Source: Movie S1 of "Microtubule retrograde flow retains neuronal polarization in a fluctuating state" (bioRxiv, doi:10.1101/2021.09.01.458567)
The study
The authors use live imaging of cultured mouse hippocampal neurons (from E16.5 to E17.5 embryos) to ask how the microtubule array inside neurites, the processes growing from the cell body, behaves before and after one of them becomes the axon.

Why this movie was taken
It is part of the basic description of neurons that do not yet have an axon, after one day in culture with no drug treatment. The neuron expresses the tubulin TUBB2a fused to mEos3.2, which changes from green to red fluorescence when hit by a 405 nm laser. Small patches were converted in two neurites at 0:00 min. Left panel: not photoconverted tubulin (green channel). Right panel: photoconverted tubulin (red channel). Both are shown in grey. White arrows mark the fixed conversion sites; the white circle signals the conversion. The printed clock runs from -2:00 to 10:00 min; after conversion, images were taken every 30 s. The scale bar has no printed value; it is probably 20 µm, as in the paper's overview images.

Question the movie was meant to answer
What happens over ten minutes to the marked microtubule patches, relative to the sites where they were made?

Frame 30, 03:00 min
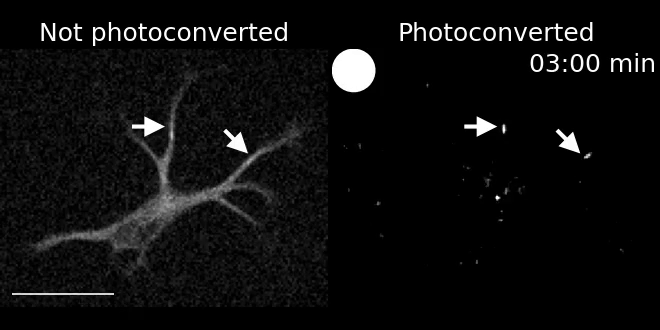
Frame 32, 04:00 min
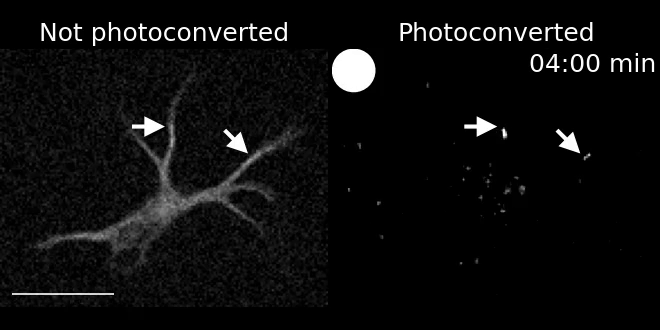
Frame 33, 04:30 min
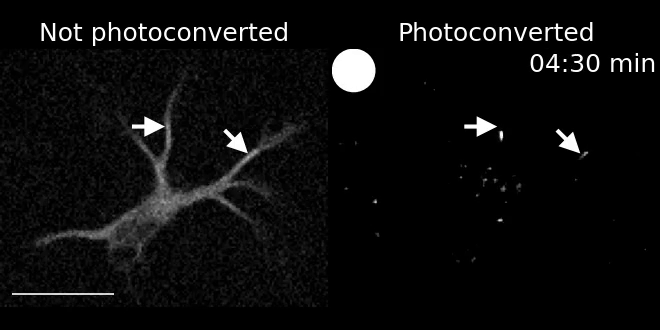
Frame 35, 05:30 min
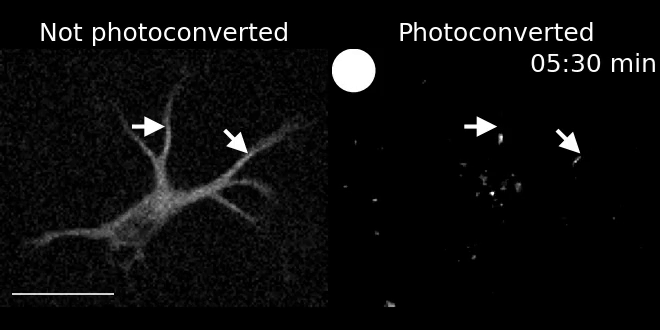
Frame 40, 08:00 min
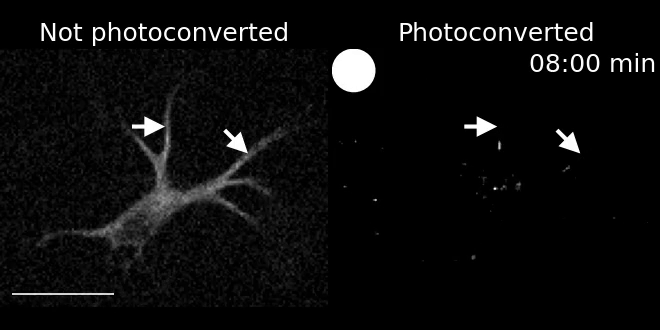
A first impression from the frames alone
Microtubule arrays of two neurites in one cell start, pause and speed up inward flow at different times. Seen: both patches hold until about 3:00. The first slides inward from 3:00 to 4:00, while the branched neurite's patch rides with its shaft until 4:30, runs fast to 5:30, pauses, restarts after 6:00 and halts again near 9:00. Stationary specks and branch points rule out field drift. Established: a pull shared through the cell body would tend to move the arrays together. Inference: a stick-slip process local to each neurite, such as an actin or motor clutch working against crosslinks or adhesion, gates the flow. The mean speed hides these bursts.

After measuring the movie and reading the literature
Two neurites start microtubule flow at different times
In one young neuron, the marked microtubules of two neurites stayed still after marking and then began to move toward the cell body about 1.3 minutes apart; why they start, and whether they later pause, is not settled.

Needed but impossible here: imaging without 405 nm conversion, faster frames, many cells, and any view of actin, adhesion or motors. The cause therefore stays untested.

Before an axon forms, the microtubule array of a neurite is carried toward the cell body. The first reader proposed that two neurites of one cell start, pause and speed up separately, and that stationary specks exclude drift.

The drift statement is wrong. Specks outside the cell and the soma shift together by about half a micrometre per axis from 2:00 to 4:00 and then return. Much of the 'riding with the shaft' was the field moving.

With this removed, the main point remains, in one cell of one. Both arrays are still at first. The first neurite's array starts at 3.1 min and the branched neurite's at 4.4 min, 1.3 min apart (95% 0.9 to 1.8); a shared start fits far worse. At 4:30 the first patch has travelled 1.7 µm and the other none, yet both end near 5 µm.

The later pauses are not established. The first patch slows, almost to rest after 8 min. The second moves in jumps that 0.25 µm of noise would give and 0.15 µm would not; its noise while bright was 0.12 µm, which favours real jumps, but it then fades to a few camera pixels.

Other movies are mixed. Staggered starts of both neurites recur in none of three. In S6 one neurite rests, runs and slows while its kinesin-rich sister hardly moves. In S7 both set off at once, then the kinesin-rich neurite rests for about 3.5 min and restarts while its sister keeps moving, although specks may disturb that track. In S3 the minor neurite flows from the start.

A switch local to each neurite is possible. So is recovery from the light: tubulin signal at the tips, also of an unlit neurite, was higher just after conversion and then fell, in the branched neurite mainly after its array began to move. A shared pull arriving with a delay is not excluded.

Fig. 1C of the paper already shows this cell with one patch displaced and the other barely so at 5:00, without comment; Fig. S2 does not resolve time. The text gives one speed per neurite and synchrony only within a neurite. PMC9635826 reports that flow differs between neurites and sometimes reverses. What is left is a measured stagger in one cell. Registered imaging every 5 s of all neurites with CAMSAP3, which needs no conversion, would decide.

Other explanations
1. Field drift or focus creates the stagger. For: a real 0.5 µm-per-axis shift at 2:00-4:00, returning just before patch 2 starts. Against: removed with specks; patch 1 starts while the shift is constant; patch 2's 5 µm run mostly follows the return. About 8%; it does explain 'riding with the shaft'.

2. The hold is a response to 405 nm conversion, with recovery at different times. For: both converted neurites hold from the first frame; tubulin signal is higher at 0:30 than at -2:00 (branched tip 17.0 to 25.9, left unconverted tip 27.7 to 45.0, soma 146 to 179), then falls at the tips, the branched tip mainly after 4:30, its onset; the authors mention light-induced stress. Against: the unconverted neurite rises too, so focus, brightness or photoswitching may be the cause; no hold in S3 or S7. About 30%; compatible with separate onsets.

3. Constant speed plus localisation noise. For the onset: rejected. For the later pauses of patch 2: about 60%, lowered because its hold-phase noise (0.12 µm) is small and S7 shows one long pause.

4. One pull through the soma with a delay from slack or distance. For: step speeds correlate 0.23 at zero lag and 0.46 with patch 2 later by 0.5 min, 0.55 after smoothing. Against: S6 and S7 correlations are negative. 19 steps per cell cannot decide. About 20%.

5. Whole-neurite retraction or bending. Against: lateral displacement under 0.4 µm; soma returns to place, right branches to within about 0.2 µm. About 7%. Tip thinning accompanies flow and may be its cause or result.

The percentages are not exclusive.

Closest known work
PMC9635826 (Sci Adv 2022; opened) is nearest. It compares flow between neurites of stage 2 neurons: mostly retrograde, occasional reversals in a subset, differences guiding Kinesin-1; local Rac1 activation drives anterograde flow in one neurite and retrograde flow in the others. Same: neurite-specific, time-varying array flow, actin-dependent. Different: in what I read it does not time the start of flow in two sister neurites over minutes. It suggests coupling between neurites, which speaks against a purely local clutch.

PMC9635824 (published version of the source; opened in passages): same flow and representative experiment; adds dynein as the motor and actin as a connector; no such timing found.

Not opened, abstract only: PMC4805541 (actin waves, possible local trigger), PMC13538037 (soma-started oscillator, possible central trigger), PMC5544698 (bulk forward translocation).

Left as new: only the measured 1.3 min stagger with holds, in one cell.

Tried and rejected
Raw centroids without drift correction: patch 1 seems to creep from 1:30 and patch 2 to move outward. Loops as replicates. Arrow overlap hiding patch 2: arrow masked and patch inspected enlarged; it lies beside the tip. Phase correlation on the fork as a drift estimate: reads almost zero dy while soma and specks show 2-3 px; a nearly vertical shaft is poorly suited to measure shift along itself (inference). Zero-lag velocity correlation as a test of independence: too few steps. First run of the other-movie tracker failed for lack of a scale bar and was redone.

